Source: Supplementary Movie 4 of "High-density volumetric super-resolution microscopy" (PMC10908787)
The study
The authors use single-molecule light field microscopy, in which a hexagonal microlens array splits the image into seven perspective views. A molecule's depth is calculated from its shift between views (parallax). They test the method by simulation and on cells.

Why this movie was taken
To follow single B-cell receptor (BCR) complexes on a live primary mouse (C57BL/6J) B cell settled on poly-lysine-coated glass, without axial scanning. Receptors are labelled with an anti-CD79b Fab-HaloTag carrying the photoactivatable dye PA-JF646. Gold beads were put on the glass as position markers. Left: raw camera data with the perspective views side by side, so one molecule can appear in several views; scale bar 20 µm. An inset magnifying a boxed part of the central view has a 2 µm bar. Right: 3D plot of reconstructed tracks, axes 0 to 7 µm, with a frame counter. The meaning of the track colours is not stated for the movie. The paper gives about 5 min for just under 10,000 frames; the counter reaches 10,000.

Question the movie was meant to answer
Where on the cell are single receptors detected, and how do they move in 3D?

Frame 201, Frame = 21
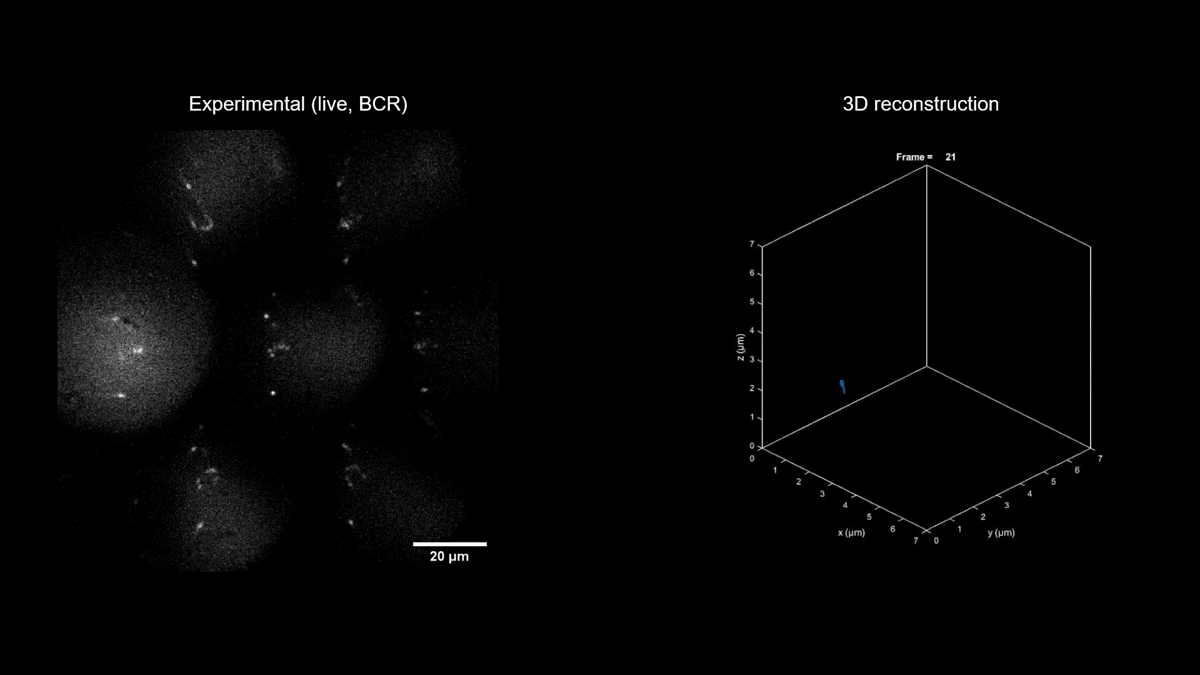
A resting mouse B cell carries its antigen receptors in the plasma membrane. Each receptor is a membrane immunoglobulin paired with the signalling chains CD79a and CD79b. In other B-cell studies, resting receptors sit mostly as monomers, dimers or loose clusters (PMC6379438, PMC9947222) and diffuse laterally, slowed by the cortical actin network; antigen binding changes this mobility (PMC9351708). Here poly-lysine holds the cell by charge, with no antigen supplied, so most receptors are probably near their resting state. Those at the contact may be slowed: single IgM receptors on mouse spleen B cells moved slowest on poly-lysine (PMC5595841). The Fab binds CD79b with one arm and should not crosslink receptors. Its dye must be photoactivated, so only a few receptors need be lit at once, and each can be followed until it bleaches or goes dark.

At about 0.6 s, the cell already shows some fluorescent receptors: several perspective views contain points and a small curved outline a few micrometres across, fitting label at the periphery of a small lymphocyte. The isolated bright spots beside it are probably gold beads. Only one receptor track has been reconstructed, spanning roughly 0.3 µm in projection. It shows displacement, but is too short to separate free from confined diffusion, and one track cannot yet reveal the cell's shape or where its receptors lie.

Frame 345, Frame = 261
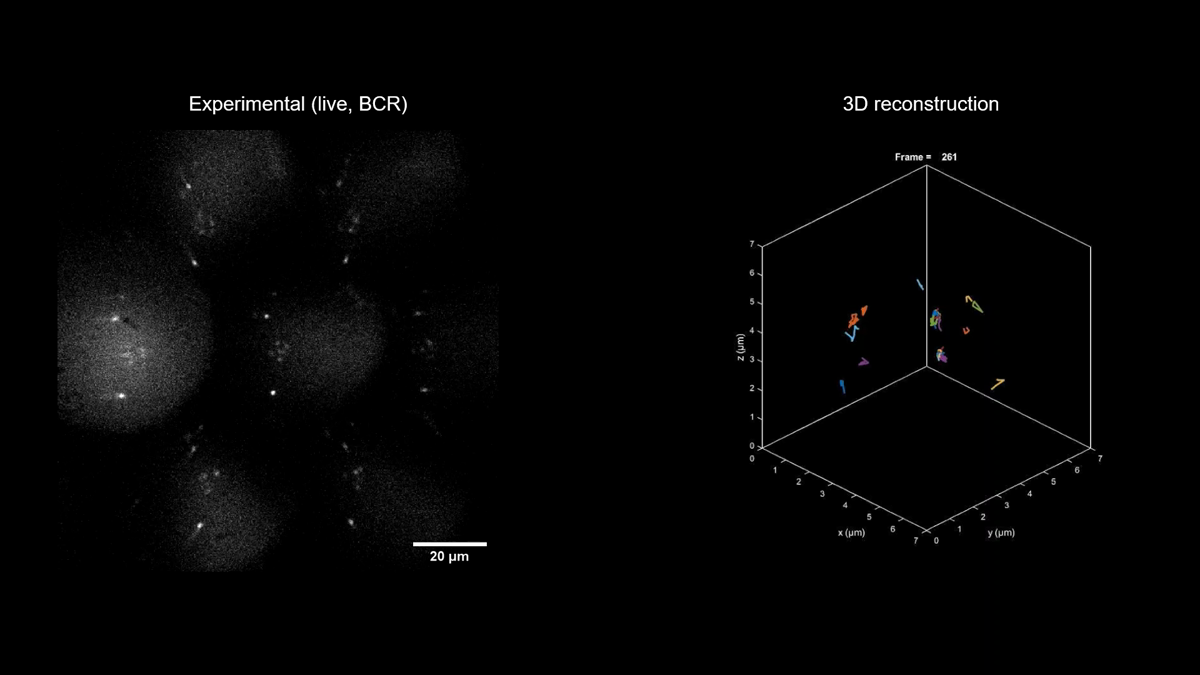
The B cell's receptors are being sampled a few at a time. Over about 7 s, light switches on some Fab-bound dyes while others go dark, so the lit points within the cell change from moment to moment, whereas the presumed beads beside it stay put. The earlier curved outline has given way to separate points, as expected if several lit receptors composed it. No new track appeared at first, then they accumulated to well over a dozen. Finished tracks stay plotted, so this growth reflects sampling, not receptors arriving at the surface.

The tracks lie in separate places several micrometres apart, consistent with receptors spread over much of a lymphocyte's membrane, though one projection cannot fix their depth. Some are open, angular paths; others overlap in two compact knots. The knots could be receptors confined by cortical actin or clustered, one slow receptor blinking and being tracked repeatedly, or chance overlap in projection. Localisation error also adds apparent movement, so these short tracks cannot yet separate mobility states.

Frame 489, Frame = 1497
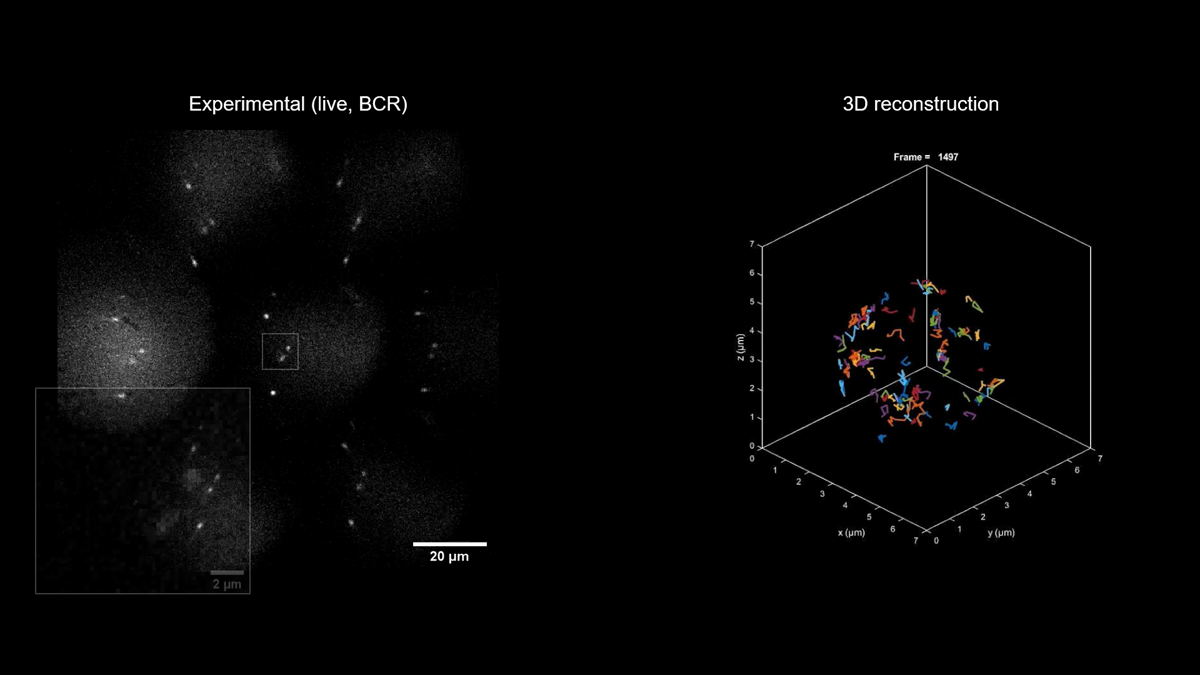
The sampled receptors now begin to trace the B cell's surface. Roughly a hundred plotted tracks, about 45 s into the recording, surround a sparsely populated middle and span about 5 µm, close to the size of a resting mouse lymphocyte. In this oblique view a flat contact patch would look about half as tall as wide, whereas the tracks are nearly as tall as they are wide. Receptors therefore lie through several micrometres of depth, as around a rounded plasma membrane, rather than only at the contact. The outline is still patchy, and the fixed viewing angle cannot confirm a hollow shell.

The track counter skips about 1,000 camera frames here, so the jump in track number is not a burst of receptor activity. The camera view shows no clear matching break, so the two panels may no longer show the same moment. Over the last 5 s or so on the counter only one or two tracks are added, while different dyes light up and go dark.

Each track still covers a small patch, mostly under a micrometre, and none crosses the cell. Cortical actin may restrain the receptors, but brief dye emission alone would cut tracks short. New dense patches could likewise reflect clustering, repeated detection or overlap along the line of sight.

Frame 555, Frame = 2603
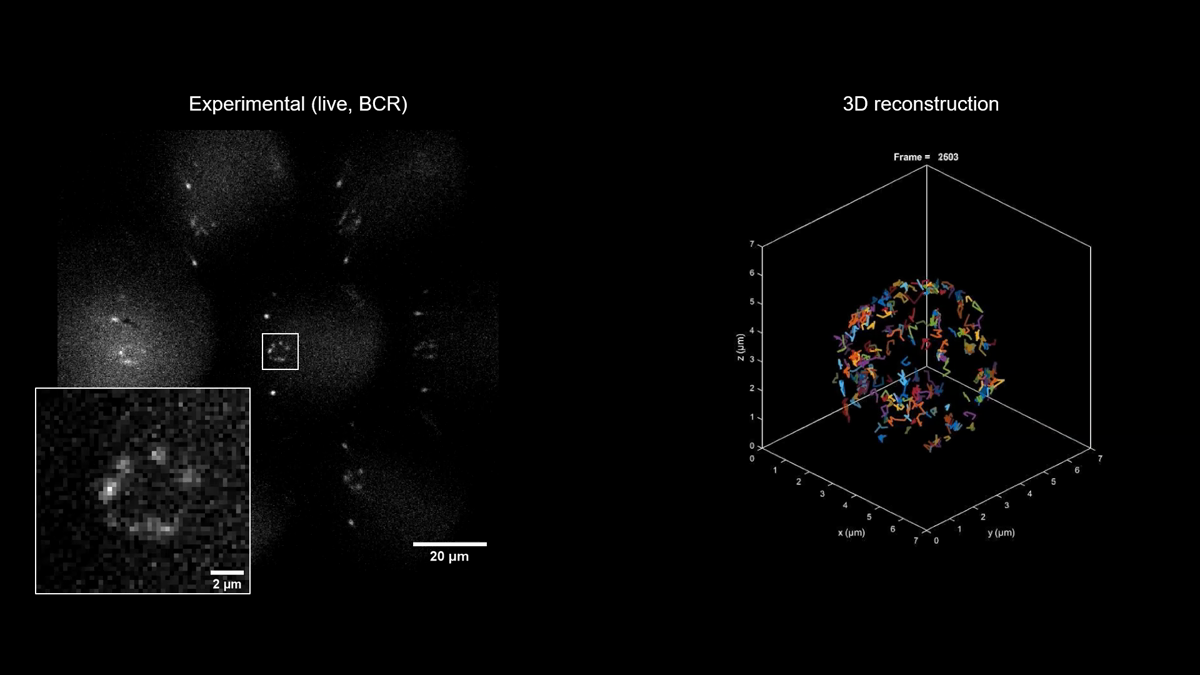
The B cell still carries its receptors all around a rounded surface. For a moment in the camera view, enough dyes are lit together to outline the cell directly: five or more spots and a short arc form an incomplete ring about 5 µm across (4.5-6 µm, as the two scale bars disagree) with a dim middle. Membrane seen edge-on projects the most label into the rim, so this supports surface receptors over an internal pool, and it strengthens the earlier reading of the curved outline at the start. A few seconds after the previous frame, only about three to five spots were lit, in changing places.

The plotted tracks, now at about 78 s on the counter, have roughly doubled, mostly during another skip of about 1,000 camera frames. Three of the ring's spots were already lit just before that jump, so the camera view probably runs on through it and the ring cannot be dated to 78 s. The new tracks fill gaps near the top, sides and lower edge while the overall span stays the same. In other work, crosslinking with soluble anti-IgM gathered receptors into a one-sided cap by about 3 min (PMC9351708); neither the ring nor the new tracks show such gathering, consistent with a monovalent Fab. Individual tracks remain short, so confinement is still unresolved.

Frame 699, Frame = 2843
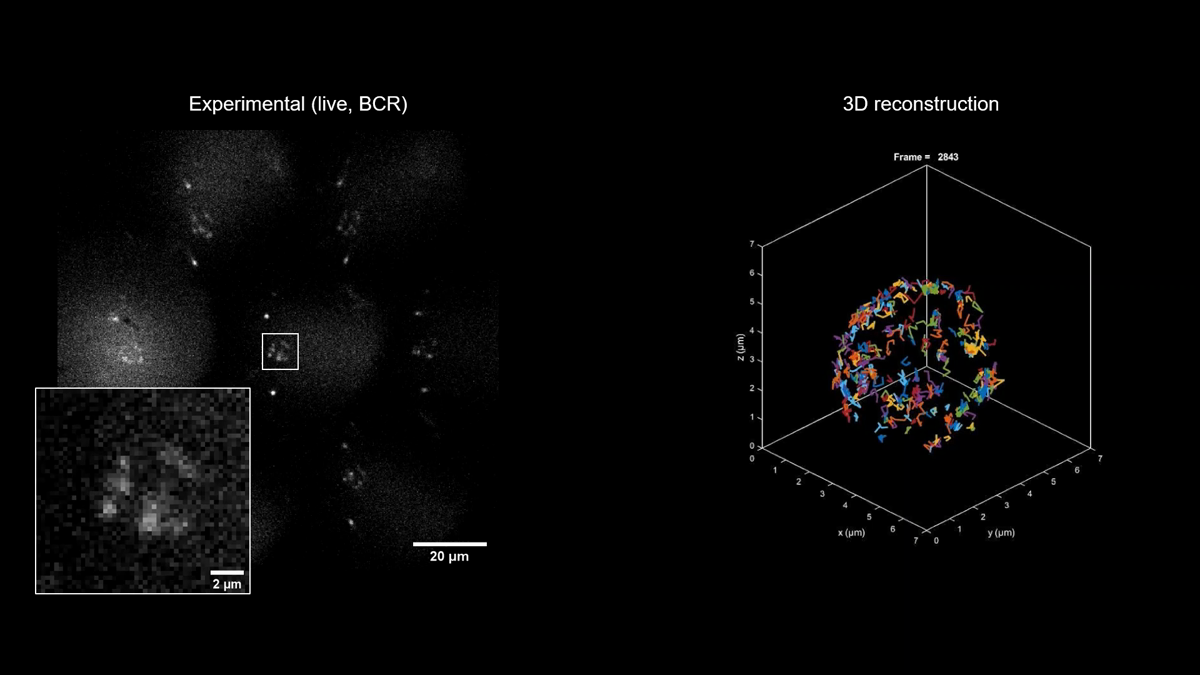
The B cell keeps its receptors spread around the same rounded surface, and no cap develops over these roughly 7 s. The ring of lit receptors breaks into changing groups of about two to six spots or blurred patches, with part of an outline returning late in the interval. Much of the pattern is replaced within about a second at the early playback pace. Such turnover probably reflects dyes switching on, blinking and bleaching, with some movement, because whole receptor patches would be unlikely to relocate across the cell and back this quickly. One site on the rim is steadier, lit through much of the middle of the interval; slow receptors, or neighbours lighting in turn, could do that.

About twenty tracks join the plot once the last jump has faded in, mostly along already sampled flanks and the lower surface, and the overall span stays about 5 µm. Compact knots thicken at several sites, most clearly on one flank, perhaps slow or corralled receptors recorded for many steps. But at 0.1 µm²/s, a plausible rate for a mobile receptor, free diffusion covers only about 0.6 µm in a second, so small tracks alone do not show confinement.

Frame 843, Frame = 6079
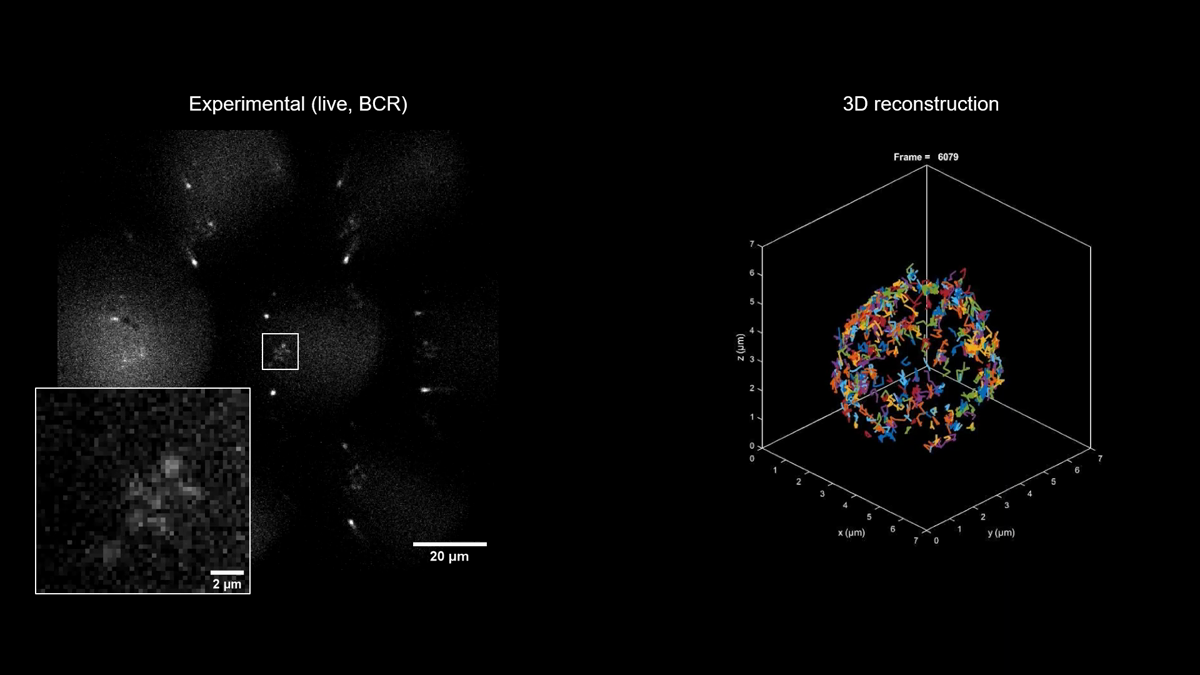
The B cell keeps its receptors around the same rounded surface to about 182 s on the track counter, nearly 100 s after the previous note. Finished tracks never leave the plot, so only new ones bear on redistribution; they fall on both flanks and all around the outline, which does not look like a cap. Most come from a skip of about 3,000 camera frames (some 90 s); only a few join in the last 5 s. The upper half gains about two and a half times as much new track as the lower half, while the middle stays sparser. That could be a real difference in receptor density or uneven activation and detection.

A few tracks now reach roughly 0.3-0.4 µm beyond the former upper edge. Microvilli or ruffles, which lymphocytes are known to carry, could put receptors there, but so could slight cell movement or depth error.

The flank knot gains overlapping tracks after this long gap. One dye emitting throughout is therefore less likely, and a lasting receptor-rich patch is possible, though edge-on membrane also stacks tracks. In the camera view the same receptors stay lit across the counter's jump, so that view did not skip. Its latest lit receptors, a faint group partly filling the cell's middle and probably on membrane seen face-on, cannot be dated to 182 s.

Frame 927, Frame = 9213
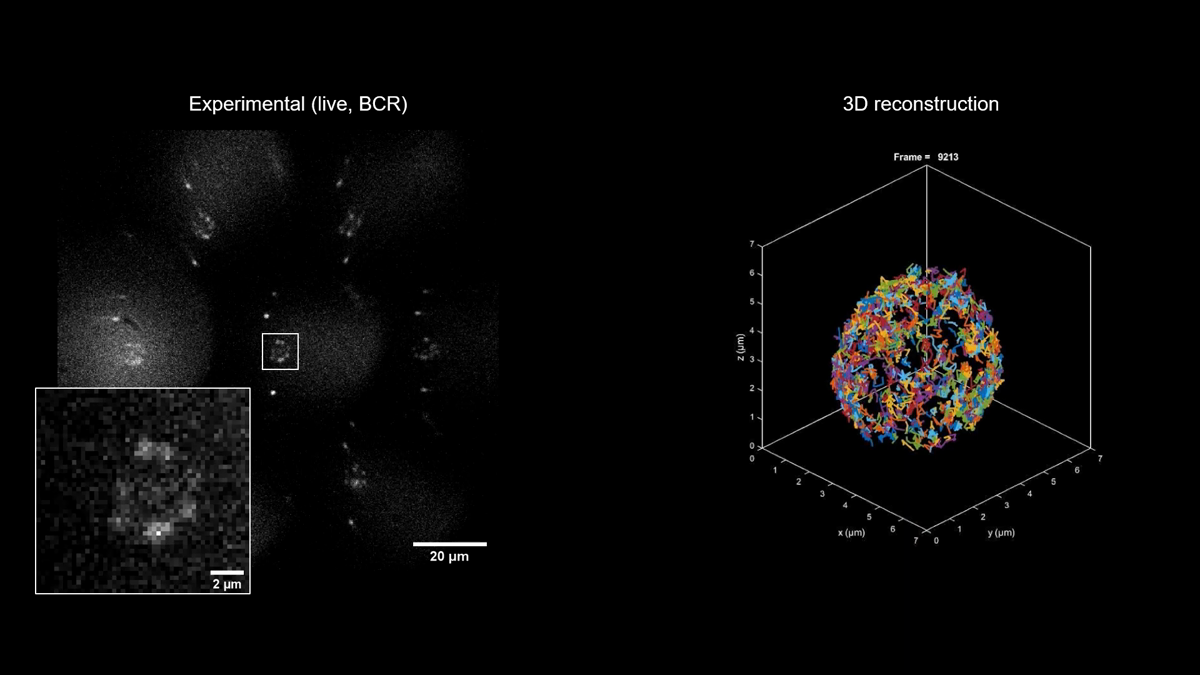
The B cell still holds its receptors around the whole rounded surface at about 276 s on the track counter. Hardly any tracks join during the first 3-4 s; nearly all the rest come from a skip of about 3,000 camera frames. These new tracks are shared almost equally between the upper and lower halves and between the two flanks, so no cap has formed. The gap adds about twice as much new track as the previous one of equal length, even though overlap now hides more. Receptors were therefore detected more often, perhaps because more dyes were being activated; the movie does not report why.

The added tracks fill the underside, so its earlier thinness was probably largely incomplete sampling rather than a lack of receptors there, presumably nearer the glass. They also fill in the upper edge to about the height of the former outliers, which favours membrane there over stray depth errors, although slight cell movement remains possible. The flank knot stands out less among similarly dense areas, weakening the case for a special patch there.

The camera view again runs on across the jump and ends in a broken ring about 5 µm across. One site on its lower rim stays lit throughout, about 4 s at the early playback pace, mostly wandering only a few tenths of a micrometre. At the 0.1 µm²/s assumed earlier, a free receptor would typically cover more than 1 µm in that time, so slow or corralled receptors, or neighbours lighting in turn within one patch, fit better.

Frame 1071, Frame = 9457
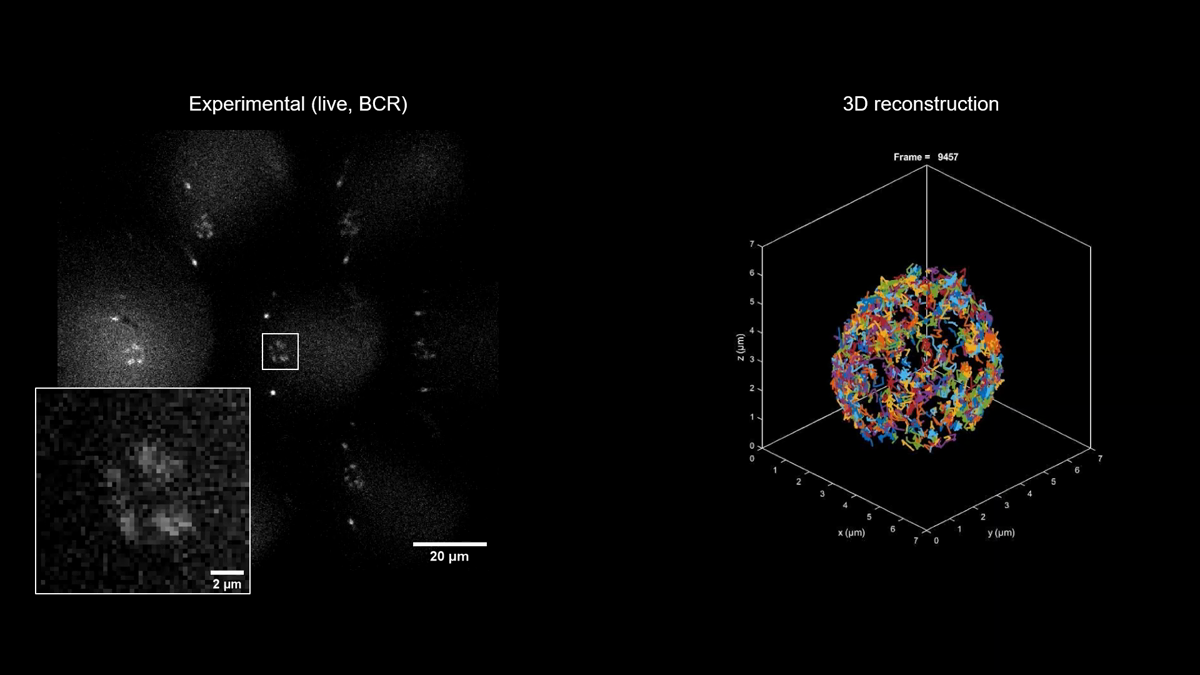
The B cell keeps its receptors around the same rounded surface for another 7 s on the track counter, to about 284 s, and neither the outline nor the spread of tracks changes. The few tracks added are scattered over the flanks, middle and lower surface, within membrane already sampled, while small gaps near the middle persist. Most conspicuously, a compact knot grows at the edge of the flank that held the earlier one, about half a micrometre away, which again allows a slow or receptor-rich region there. New tracks this late show that some dye remains to be activated or to recover.

In the camera view, one bright, compact spot on the upper rim goes dark, and within about 1 s another becomes the brightest some 1.5 µm away. The second site was already faintly lit beside the first, so a different receptor lighting up, not one long jump, explains the change. A ring of about five spots or short arcs then appears, dims within a fraction of a second and lingers as a fainter broken ring. Such rapid fading probably reflects dye blinking or bleaching, not loss of receptors from the surface.

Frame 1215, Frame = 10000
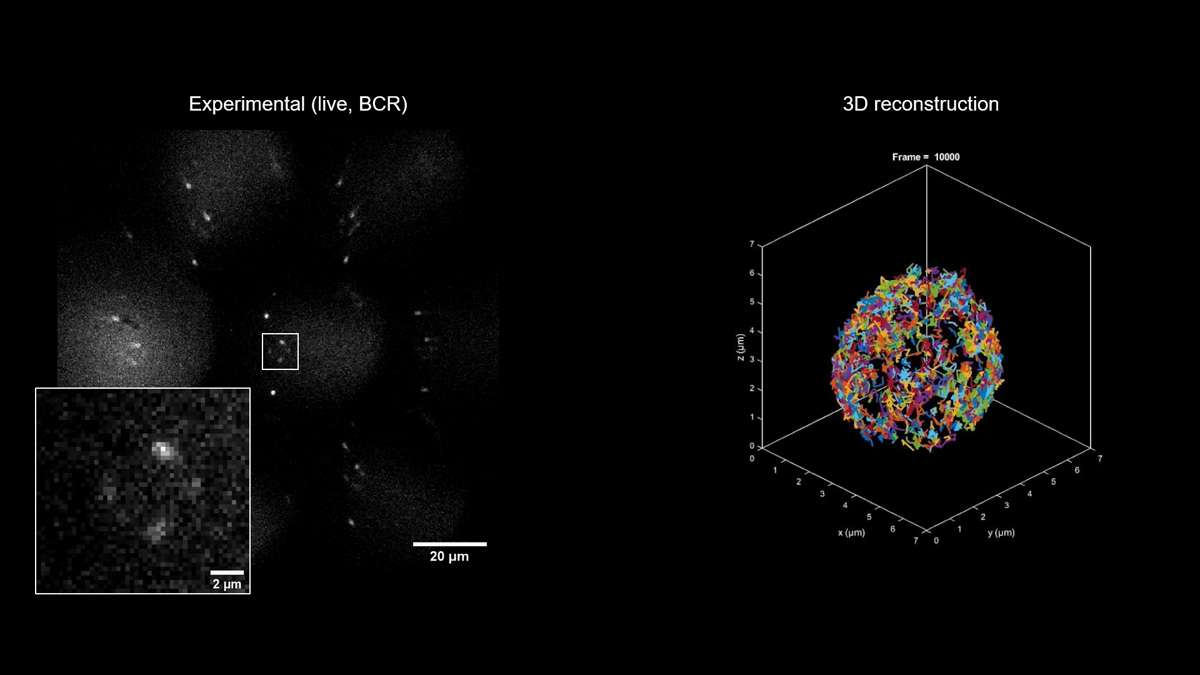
The B cell's track record ends at about five minutes with receptors still spread around the rounded surface. The final tracks, mostly from a skip of about 500 camera frames (roughly 15 s), fall within membrane already sampled on all sides, so no cap has formed, which fits a cell whose receptors were not crosslinked.

The plot then stops at frame 10000 while the camera view runs on. That view has shown no break at the counter's jumps, so it probably covers a much shorter stretch than five minutes. Lit receptors form a broken ring, then thin to about four spots around a rim some 5 µm across. For the last second or so at the early playback pace, the spots at the top and bottom stay lit from view to view, each moving within about 0.5 µm. Lit spots on one side appear to creep about 1 µm along the rim. Slow or locally diffusing receptors fit the steady pair, and diffusion in the membrane the creeping one, though neighbours lighting up in turn would look similar.

Overall, the movie places receptors over most of the plasma membrane, through its whole depth rather than only at the contact, moving along short local paths. It does not show whether actin, clustering or brief dye emission keeps those paths short.

